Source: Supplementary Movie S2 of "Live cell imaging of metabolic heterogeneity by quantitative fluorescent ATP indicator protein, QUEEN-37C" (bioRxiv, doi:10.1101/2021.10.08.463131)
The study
The authors develop QUEEN-37C, a single-fluorescent-protein ratiometric ATP indicator for living mammalian cells at 37°C, and use it to estimate ATP in single cells, including cells given inhibitors of energy metabolism.

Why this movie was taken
It shows selected fields from the oligomycin A (oliA) test on MDCK II dog kidney epithelial cells stably expressing QUEEN-37C, grown to different densities. Title cards give the density (the first reads 112 cells/field; a field is about 0.1 mm²). One field was chosen per density and drug condition. Cells get mock medium, then oliA (10 µg/ml, blocks mitochondrial ATP synthase), then oliA plus oxamate ("+oliA +oxa"; 20 mM oxamate, inhibits lactate dehydrogenase in glycolysis). Confocal images; colour is the 405/488 nm excitation ratio, from purple/blue (low ATP) to red (high); the printed key runs from 0 to 6.2 mM. Nuclei have weak QUEEN signal and look dark. Clock at top right in minutes; frames about 20 min apart. Scale bar not given.

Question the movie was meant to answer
How does ATP in individual MDCK cells respond to these inhibitors, and does the response depend on cell density?

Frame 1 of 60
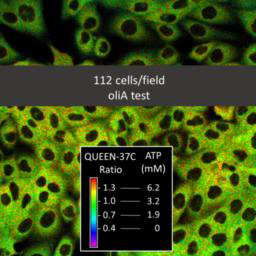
These MDCK II kidney epithelial cells are holding millimolar ATP in their cytoplasm, as expected when synthesis keeps pace with use. Most read a QUEEN-37C ratio of about 1.0 to 1.2, roughly 3 to 5 mM on the printed key. The sensor carries an ATP-binding bacterial ATP synthase ε subunit, and binding shifts its excitation toward 405 nm. Because the nuclei are nearly empty of signal, the readout is cytoplasmic.

ATP comes from mitochondrial ATP synthase, driven by the proton gradient, and from glycolysis, which needs lactate dehydrogenase to regenerate NAD⁺ when respiration cannot. Na⁺/K⁺-ATPase, protein synthesis and the cytoskeleton spend it. Oligomycin A will remove the mitochondrial supply and test whether glycolysis can cover demand; oxamate will then restrict that backup.

At this density the epithelium is incomplete: packed sheets with close-set nuclei lie beside cell-free gaps bordered by spread or elongated cells. Those looser cells read somewhat lower than the packed ones, perhaps a real density effect, though thin, dim cytoplasm makes the ratio less reliable. Pixel-scale speckle is probably noise rather than ATP microdomains. The title card hides part of the field and no clock shows, so I take this as the untreated state, probably mock medium, with no sign of energy collapse.

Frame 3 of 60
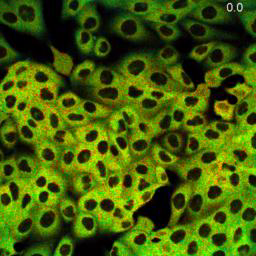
The cells have not changed: every cell visible in both frames has the same outline and ratio, so this is the same moment with the title card removed. The clock now reads 0.0 min and no drug label is shown, which supports reading it as the untreated baseline, with ATP supply matching use throughout the epithelium.

The uncovered cells weaken my earlier suggestion that looser cells hold less ATP. Several cells bordering gaps, including those along the edge of the central hole and a few compact ones lacking a visible nucleus, read as high as the packed sheet or higher, at roughly 4 to 6 mM. The lower readings belong mainly to the spread, dim cells, so cell shape, thin cytoplasm or individual metabolic state may matter more than a free edge. Neighbours differ modestly, and no cell approaches the near-zero ratio that would mark energy failure. Later drops can be judged against this starting spread.

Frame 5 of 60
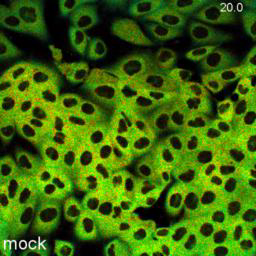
The epithelium keeps its ATP supply close to demand through mock treatment: after 20 min most packed cells still read roughly 3 to 5 mM. The pool is not perfectly flat, though. The typical QUEEN-37C ratio eases from about 1.12 to 1.07, some 0.5 mM, across the field, so a fall of that size later could not be credited to a drug. The cells are also spending ATP on movement. Around the central gap, neighbours have pushed inward and closed nearly half of its area, probably through actin-driven protrusion and crawling; its upper end has narrowed, while one bordering cell now bulges into the space.

Some individual readings shift with cell state. A spread cell in the sparse region has lost its visible nucleus and its ratio has risen, whereas compact, nucleus-free cells beside the small gap now show nuclei and read closer to their neighbours. Nuclear envelope breakdown and reassembly around mitosis could explain both, but a changed focal level could too, as chromosomes are not labelled. My earlier high readings at gap edges may therefore partly reflect transient cell states rather than position.

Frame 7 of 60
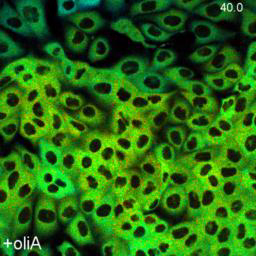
Oligomycin A has now been added, and cutting off mitochondrial ATP synthase lowers ATP unevenly rather than collapsing it. Most packed cells slip only slightly in QUEEN-37C ratio, so glycolysis is probably covering most of their demand. Some cells fall clearly further: several spread cells in the sparse region, with the lowest at its outer edge, and, inside the packed sheet, a patch containing three close-set nuclei, perhaps one multinucleate cell. That patch keeps a sharp ratio step against its neighbours, which suggests that each cell's own balance of glycolysis and demand sets its level, with little ATP shared. Sparse cells may rely more on mitochondria, but their lower starting ratios make this tentative.

Enough ATP remains for movement: cells keep closing the gap low in the sheet. The spread cell without a visible nucleus has narrowed and drawn out a thin tail instead of rounding up, so my mitosis explanation for it now looks unlikely.

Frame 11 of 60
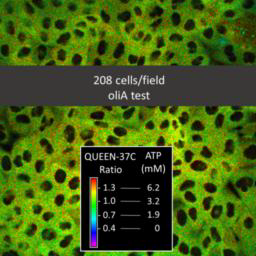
Adding oxamate on top of oligomycin A emptied the ATP pool of every cell in the sparser culture. Within 20 min, by 60 min on the clock, packed and spread cells alike had fallen to a QUEEN-37C ratio near 0.4 to 0.5, the bottom of the ATP scale. This supports the view that glycolysis had carried them through oligomycin. In the companion oxamate test, oxamate alone already took a 120-cell field to about 0.7, so lactate dehydrogenase-dependent glycolysis is probably the larger supplier at this density even when mitochondria are free to work. With ATP synthase blocked as well, respiration probably slows and oxidizes less NADH, leaving almost no route to NAD⁺, so glycolysis stalls while ATP use continues. The low-ATP multinucleate patch no longer stands out, as all cells are near the sensor's floor. The sheet stayed attached. The gap low in it, which had shrunk to about a tenth of its first area, barely closes further, as expected if movement lacks ATP, though a nearly closed gap might slow anyway.

The current field shows different cells at 208 cells/field, so its high ratio is not recovery. This nearly continuous epithelium, presumably untreated, reads about 3 to 5 mM, with much the same spread as the sparser field.

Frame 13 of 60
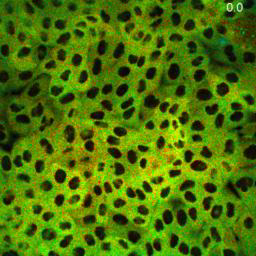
The cells have not changed: those visible in both frames have the same outlines and QUEEN-37C ratios, and the clock reads 0.0 min with no drug label, so this is the untreated baseline of the denser culture.

Uncovered, the epithelium proves almost continuous, with supply meeting demand throughout: most cytoplasm reads roughly 3 to 5 mM ATP, and no cell is near the sensor's floor. Cells in the middle of the sheet average a ratio near 1.14, about 0.5 mM above those toward the upper and lower margins, and locally reach perhaps 5 to 6 mM. Crowding alone does not account for this, because across the whole field a cell's ratio hardly follows how close its neighbours' nuclei are. Lower demand, more glycolysis, or tissue height and focus could contribute, since the small, partial nuclear profiles suggest that nuclei lie at different depths. The few dark clefts and dim patches could be gaps or weakly expressing cells, and their ratios are unreliable.

This baseline resembles the sparser sheet's, so any density effect should show more clearly under oligomycin.

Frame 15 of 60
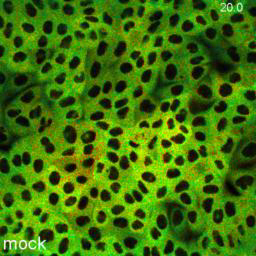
The denser epithelium keeps ATP synthesis close to demand through the mock medium change. At 20 min most cytoplasm still has a QUEEN-37C ratio corresponding to roughly 3 to 5 mM, but the whole sheet has slipped by about 0.04, as the sparser culture did. A later fall of that size could therefore be put down to fluid exchange or time alone; a drug effect has to be larger.

The central cells remain ATP-richer than those toward the margins by the same small amount. Many nuclei there now show fuller profiles, including where nuclei were previously faint or missing, so the optical section probably cuts these cells at a different level. Because the higher ratio survives that change, focus alone is a less likely cause, and a lasting difference in supply or demand becomes more plausible.

Dim areas have widened near several large or loosely packed cells. These cells may have thinned or pulled apart, but the shifted section could also be exposing height differences in the sheet. Without a sharp local ratio drop, this is not evidence of energy failure.

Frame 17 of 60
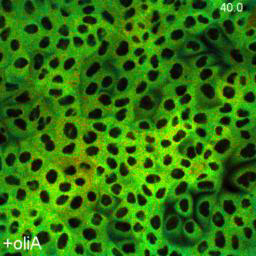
The denser epithelium barely loses ATP when oligomycin A blocks mitochondrial ATP synthase. Within at most 20 min of the drug, the QUEEN-37C ratio slips by about 0.03 to 0.05 across the sheet, no more than it did in mock medium, so little of the fall can be credited to the drug; most cytoplasm still reads roughly 3 to 4 mM. Glycolysis is therefore probably meeting nearly all demand here too. A companion time course at 210 cells/field agrees, holding steady for about 20 min under oligomycin. Unlike the sparser culture, no cell in clear signal drops sharply below its neighbours, perhaps because spread cells, which fell furthest there, are rare here. The central cells remain the ATP-richest by the same margin, so their advantage does not seem to depend on ongoing mitochondrial synthesis.

The sheet keeps rearranging. Low in the sheet, toward one margin, several cells now show a brighter rim around the nucleus and dim clefts between them, as if their edges had thinned or separated, while a dim area higher up has filled with cytoplasm. Similar dimming began in mock medium, so oligomycin need not be the cause, and a focus change could contribute.

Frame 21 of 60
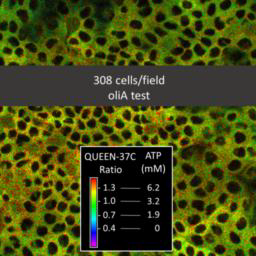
Oxamate on top of oligomycin A emptied the ATP pool of the 208-cell culture as completely as in the sparser one: by 60 min every cell in clear signal read near 0.4 to 0.5, probably below 1 mM. These cells had hardly responded to oligomycin, so glycolysis must have been carrying them. In the companion test at a similar density, oxamate alone took cells to about 0.5, so most of this loss may not need the mitochondrial block at all. The central cells lost nearly all of their ATP advantage too, which suggests it depended on glycolysis, although differences are hard to resolve near the sensor's floor. The nuclei barely shifted and the sheet stayed together, so energy failure had not yet detached cells.

The current field shows another culture, 308 cells/field and presumably untreated. Its small, close-set nuclei have narrow cytoplasm between them, and most cells read about 1.1 to 1.2, roughly 4 to 5 mM, with higher patches. This baseline exceeds both sparser ones, favouring a density effect on resting ATP, but it is only one field.

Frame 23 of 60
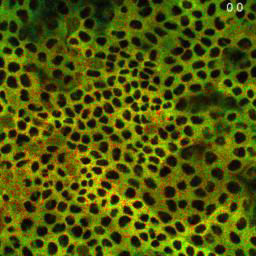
The cells have not changed. Every cell visible in both frames keeps its outline and QUEEN-37C ratio, and the clock reads 0.0 min with no drug label, so this is the untreated baseline of the 308-cell culture.

Uncovered, the epithelium shows that crowding varies a good deal within the sheet while resting ATP hardly varies with it. Cells among small, close-set nuclei read about 1.21 and those with larger, wider-spaced nuclei about 1.19, both near 5 mM. The loosely packed area low on one side matches the crowded centre; only the upper margin is lower, near 1.15 or 4.5 to 5 mM. So at rest supply follows demand whatever the local packing, and crowded cells gain at most a trace. Some patches without clear nuclei also read high but are noisy, probably because the section passes above or below their nuclei. The dim clefts may be dips in the sheet or weakly expressing cells, so their lower ratios are unreliable.

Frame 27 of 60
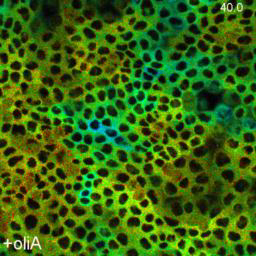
Blocking mitochondrial ATP synthase now exposes local weak spots in this crowded epithelium. In mock medium ATP slipped only modestly and fairly evenly, but by 40 min, with oligomycin A, groups of adjoining cells in the middle and upper sheet have dropped. Their lowest QUEEN-37C ratios suggest about 2 mM, while many other cells still hold roughly 3 to 5 mM. Glycolysis probably covers demand in most cells but falls short in these groups. In a companion time course at 430 cells/field, such patches were already low in the first image after oligomycin and then held or recovered slightly, so ATP here has probably settled at a lower level rather than still falling.

The more crowded cells are hit harder: those with the closest-set nuclei now read about 1.03 against 1.10 for the most widely spaced, although they were level or slightly ahead at rest. Crowding therefore does not protect these cells from oligomycin.

Several patches fade gradually across neighbours, hinting at a shared cause such as local glucose supply, drug access, lineage or junctional exchange; these frames cannot separate them. Low-ATP, partly rounded cells also border a sharp dark gap that has opened within an earlier dim cleft, perhaps from detachment or a dip in the sheet.

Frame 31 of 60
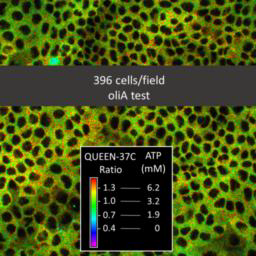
Oxamate added to oligomycin emptied the ATP pool throughout the 308-cell culture. By 60 min the low patches and their ATP-rich neighbours alike read about 0.4 to 0.5, near the sensor's floor. The cells that had kept 3 to 5 mM under oligomycin were therefore living on glycolysis, and the patches probably marked where glycolysis matched demand less well. Most nuclei kept their places, so the sheet stayed attached, although the dark gap remained and a dim area among larger cells widened. That could be a change in tissue height or focus as easily as damage.

The current field is a new culture, 396 cells/field and presumably untreated. Its crowded cells mostly read about 1.0 to 1.2, roughly 3 to 5 mM, no advantage over the 308-cell sheet, so any rise in resting ATP with density may level off. Cells with larger, wider-spaced nuclei read about the same as crowded ones. One compact cell without a visible nucleus holds only about 2 mM before any drug. It may be dying or being extruded, but its outline is partly hidden.

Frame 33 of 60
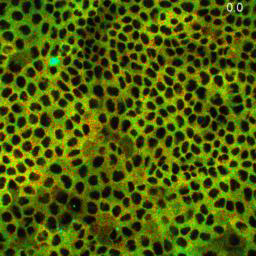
The cells have not changed: nuclei and QUEEN-37C ratios match wherever both frames show them, and the clock reads 0.0 min with no drug label, so this is the untreated baseline of the 396-cell culture.

Uncovered, the epithelium is continuous and keeps ATP supply matched to demand, mostly at roughly 3 to 5 mM. Cells with larger, wider-spaced nuclei in the lower middle hold practically the same ATP as the crowded clusters, so packing explains almost none of the variation at rest. Patches without clear nuclei are dim and noisy, probably because the section misses their nuclei.

The compact low-ATP cell can now be seen whole. It is about the size of a neighbour's nucleus, bright, and tightly enclosed by cells with normal ATP, so its deficit is its own. Crowded MDCK sheets are known to extrude cells, and those with the least ATP are selected [PMC12571905]; this could be such a cell, or a dying fragment on its way out, but one time point cannot show extrusion.

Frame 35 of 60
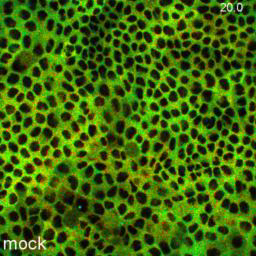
The crowded epithelium has cleared its failing cell from this plane while the rest of the sheet keeps ATP supply close to demand. By 20 min in mock medium, the compact low-ATP cell has gone, and cells with normal ratios fill its place with no visible hole. That strengthens the case for extrusion, in which neighbours are known to contract and close beneath an expelled cell, but it could also have moved out of the optical section or fragmented; the expulsion itself was not seen.

Across the sheet, the QUEEN-37C ratio slips slightly, with fewer of the highest readings, though most cytoplasm still reads roughly 3 to 4.5 mM. The 308-cell culture slipped similarly, so medium change or slow optical drift may contribute, and an equally small fall under oligomycin could not be credited to the drug. Most nuclei shift together, largely from field movement, while a few fade or reappear, probably as the section's depth changes.

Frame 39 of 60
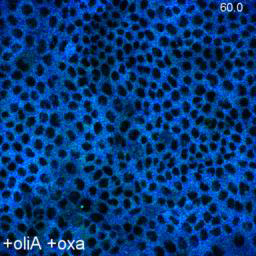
The most crowded epithelium so far splits into ATP-poor and ATP-sufficient cells under oligomycin A, then loses its ATP everywhere once oxamate also restricts glycolysis. By 40 min a large connected patch in the upper sheet and a smaller one lower on the opposite side, both rich in small, close-set nuclei, have fallen to about 1 mM or less, far beyond the slip in mock medium. Elsewhere many cells still hold roughly 3 to 4 mM. These patches fall lower than in the 308-cell field, so some crowded cells apparently depend heavily on mitochondria. Their glycolytic capacity or glucose supply may be limited.

A few isolated cells also drop beside better-supplied neighbours, which argues for cell-specific limits and against patchy drug access as the sole cause. By 60 min all clear cytoplasm reads near 0.4 to 0.5, close to the sensor's floor, showing that the survivors relied on glycolysis. The nuclei largely keep their arrangement, so the sheet remains attached.

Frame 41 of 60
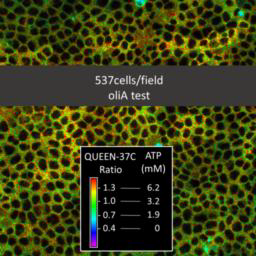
This new culture, 537 cells/field and presumably untreated, shows the epithelium at its tightest packing so far, with ATP supply still matching demand. Each nucleus fills most of its cell's profile, leaving cytoplasm as a thin rim in a near-continuous honeycomb, as expected if crowding has made the cells narrow and probably taller. Most rims read about 1.0 to 1.25, roughly 3 to 5.5 mM, with connected groups at the upper end and dimmer regions nearer 3 mM. Resting ATP therefore overlaps that of the 308- and 396-cell sheets, supporting a plateau with density, although such thin rims make the ratio noisier.

At least four small, bright bodies without visible nuclei stand out at roughly 1.5 to 2 mM before any drug. They resemble the low-ATP cell that vanished from the 396-cell sheet and are more numerous here, which fits crowding-driven extrusion of failing cells. They could equally be dying cells or fragments, and one time point shows no expulsion.

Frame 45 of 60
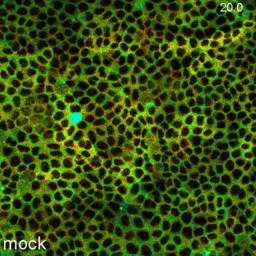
The most crowded epithelium so far keeps most of its cells energised in mock medium while its few low-ATP cells turn over. One compact body at the centre of the sheet at 0 min has left the plane by 20 min, with cells closed in around its site. Another, a short way off, has shrunk to a fainter remnant, and the one at the upper edge has faded. Meanwhile a bright, cell-sized body without a visible nucleus, reading about 0.65 or roughly 1.5 mM, has appeared in an ATP-rich cluster where none stood before. This turnover supports crowding-driven extrusion, with the sheet sealing beneath each departing cell; in MDCK II sheets ATP is known to fall before a crowded cell shrinks and leaves [PMC12571905]. A change of focal level, debris settling on the sheet or, for the new body, mitotic rounding remain possible.

Across the sheet the QUEEN-37C ratio slips slightly, to roughly 3 to 4.5 mM in most cells, as it did in the 308- and 396-cell cultures. The ATP-rich clusters mostly persist, so only a larger fall under oligomycin should count as a drug effect.

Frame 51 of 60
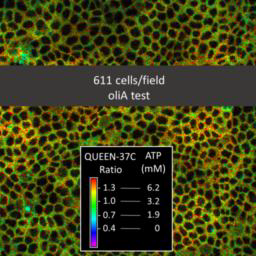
The 537-cell epithelium splits under oligomycin A, then oxamate drains most of it. By 40 min a connected chain of crowded cells that had been ATP-rich has fallen to a QUEEN-37C ratio near 0.6, while a cluster across the sheet still reads 1.2 or more. High resting ATP therefore does not predict how well glycolysis can replace mitochondria. A new compact body without a visible nucleus, near the sensor's floor, has also appeared, while the one that arose in mock medium has shrunk to a remnant, against mitotic rounding and consistent with extrusion or death.

By 60 min most cells read about 0.45 to 0.55, but two small groups stay near 0.6 to 0.65, perhaps 1 to 1.5 mM. One had been intermediate under oligomycin, near 0.9, and fell by about a third. The other belongs to the collapsed chain, which had little left to lose and barely changed. Cells already starved by oligomycin may have cut ATP use, or these groups may simply be slower to empty.

The 611-cell culture now showing, presumably untreated, reads about 1.05 to 1.3, roughly 4 to 6 mM. Its typical cell, near 1.2, matches the 308- and 537-cell baselines, so resting ATP still looks level across the denser sheets.

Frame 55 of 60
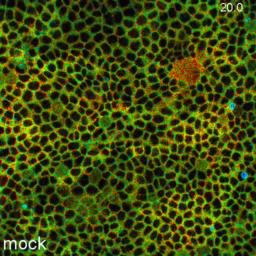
The most crowded epithelium keeps supply close to demand in mock medium while individual cells fail. At 0 min, one bright two-lobed body near a margin reads about 0.95, roughly 3 mM, already below its neighbours. By 20 min a smaller body at the same place reads about 0.55, near 1 mM, so one cell apparently shrinks as its ATP runs down, without any inhibitor. Another compact body, below 1 mM, has appeared farther along the same margin among cells that read normally 20 min earlier; two older ones persist, and an irregular cluster has faded. This fits cell death or extrusion, and in MDCK II sheets low ATP is known to precede shrinkage and extrusion [PMC12571905], though expulsion itself is not visible.

Several rounder, nucleus-free cells, some new, instead read close to their neighbours; they may be mitotic, or cut away from their nuclei.

A nucleus-free patch several cells wide has become more distinct, near 1.3. The section probably crosses cytoplasm above or below the nuclei, perhaps where the sheet is lifting into a dome, as MDCK cells are known to do; its noise makes the high ATP uncertain.

Elsewhere the ratio slips to about 1.0 to 1.2, as in earlier mock treatments.

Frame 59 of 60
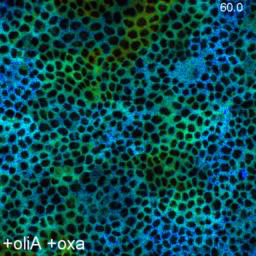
The most crowded epithelium loses much of its ATP once oxamate joins oligomycin A, but at this moment less completely and less evenly than the sparser cultures. By 40 min oligomycin had lowered scattered groups to a QUEEN-37C ratio near 0.6 to 0.7, while many others stayed near 1.0 to 1.3. By 60 min most cells read about 0.5 to 0.75, yet clusters keep roughly 0.85 to 1.0, perhaps 2.5 to 3 mM.

The ranking reverses. Cells that had held up best, including the nucleus-free patch, fall furthest: the patch goes from above 1.3 to about 0.5, so its earlier high ratio probably did reflect ATP despite the noise. Cells that oligomycin had brought to an intermediate level keep the most, and a few of the groups that had dropped now read as high or slightly higher, though others fell further. The former probably lived on lactate dehydrogenase-dependent glycolysis at a high rate of use.

The same reversal appears in a companion recording at 430 cells/field in the first image after oxamate, and there the lingering cells empty within a few minutes. So these clusters may be slower to run down, perhaps because oligomycin had already made them cut ATP use, rather than durably protected. Slower oxamate entry or a pH effect on the sensor is also possible.

The sheet stays attached. Density therefore seems to increase cell-to-cell differences rather than simply protect, judging from one field each.

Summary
MDCK II cells hold millimolar cytoplasmic ATP because mitochondrial ATP synthase and glycolysis together match what pumps, biosynthesis and the cytoskeleton spend. In all six cultures, 112 to 611 cells/field, most cells read roughly 3 to 6 mM at 0 min. Through mock medium to 20 min, ATP slipped slightly in every culture.

By 40 min, within at most 20 min of oligomycin A, the two sparser sheets had lost little more than in mock medium, apart from a few spread cells and one multinucleate patch at 112 cells/field. From 308 cells/field upward, groups of adjoining cells fell to about 2 mM or less while others held 3 mM or more, so glycolysis probably covered demand in some cells but not others. The more crowded cells in each of these sheets fell further.

By 60 min, with oxamate added, ATP had fallen near the sensor's floor throughout the sheets up to 396 cells/field. Small groups kept about 1 to 1.5 mM at 537 cells/field, and larger clusters kept roughly 2.5 to 3 mM at 611. The sheets stayed attached throughout.

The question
The movie answers partly. It clearly shows that individual cells respond differently to oligomycin and that most lose ATP after oxamate joins it. Density appears to matter: most cells resist oligomycin in frames 7 and 17, connected low-ATP patches appear in frame 27 and the denser 40-min fields, and depletion at 60 min is near-uniform in frame 39 but patchy in frame 59. Resting ATP shows only a weak, inconsistent rise with density and hardly follows local packing.

The companion oxamate test points the same way. Oxamate alone took fields of 120 and 197 cells to ratios near 0.7 and 0.5 but left a 608-cell field near 1.1, so reliance probably shifts from glycolysis toward mitochondria with density, unless oxamate enters tight sheets poorly. Longer oligomycin exposure is an unlikely cause of the final fall: in companion time courses ATP held for 20 min or more under oligomycin, then collapsed within minutes of oxamate. One field per density still cannot separate density from chance differences between fields.

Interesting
1. Low-ATP patches under oligomycin span connected cells (frame 27), suggesting shared lineage, local glucose supply or junctional exchange. The clustering is clear, its cause unknown. Lineage barcoding, varied glucose, flow and gap-junction block could separate these.

2. At 611 cells/field, oxamate reverses the ranking that oligomycin set: cells that had held up fall furthest, while cells oligomycin had already lowered keep more (frame 59). The same reversal appears briefly at 430 cells/field in a companion recording before all cells empty, so frame 59 may catch an unfinished collapse. I am confident of the pattern, not of its cause; cells lowered by oligomycin may have cut ATP use, and sensor pH effects remain possible. Imaging each minute past 60 min with a pH sensor and an ATP-insensitive control would test this.

3. Compact, low-ATP bodies vanish, shrink or appear in crowded sheets without drugs (frames 33–35, 41–45 and 55). This fits published work in which crowded MDCK II cells lose ATP before they shrink and extrude, and oligomycin raises extrusion [PMC12571905]. The turnover is fairly clear here, but extrusion and the order of events are not. Fast 3D imaging with membrane and caspase markers would test both.

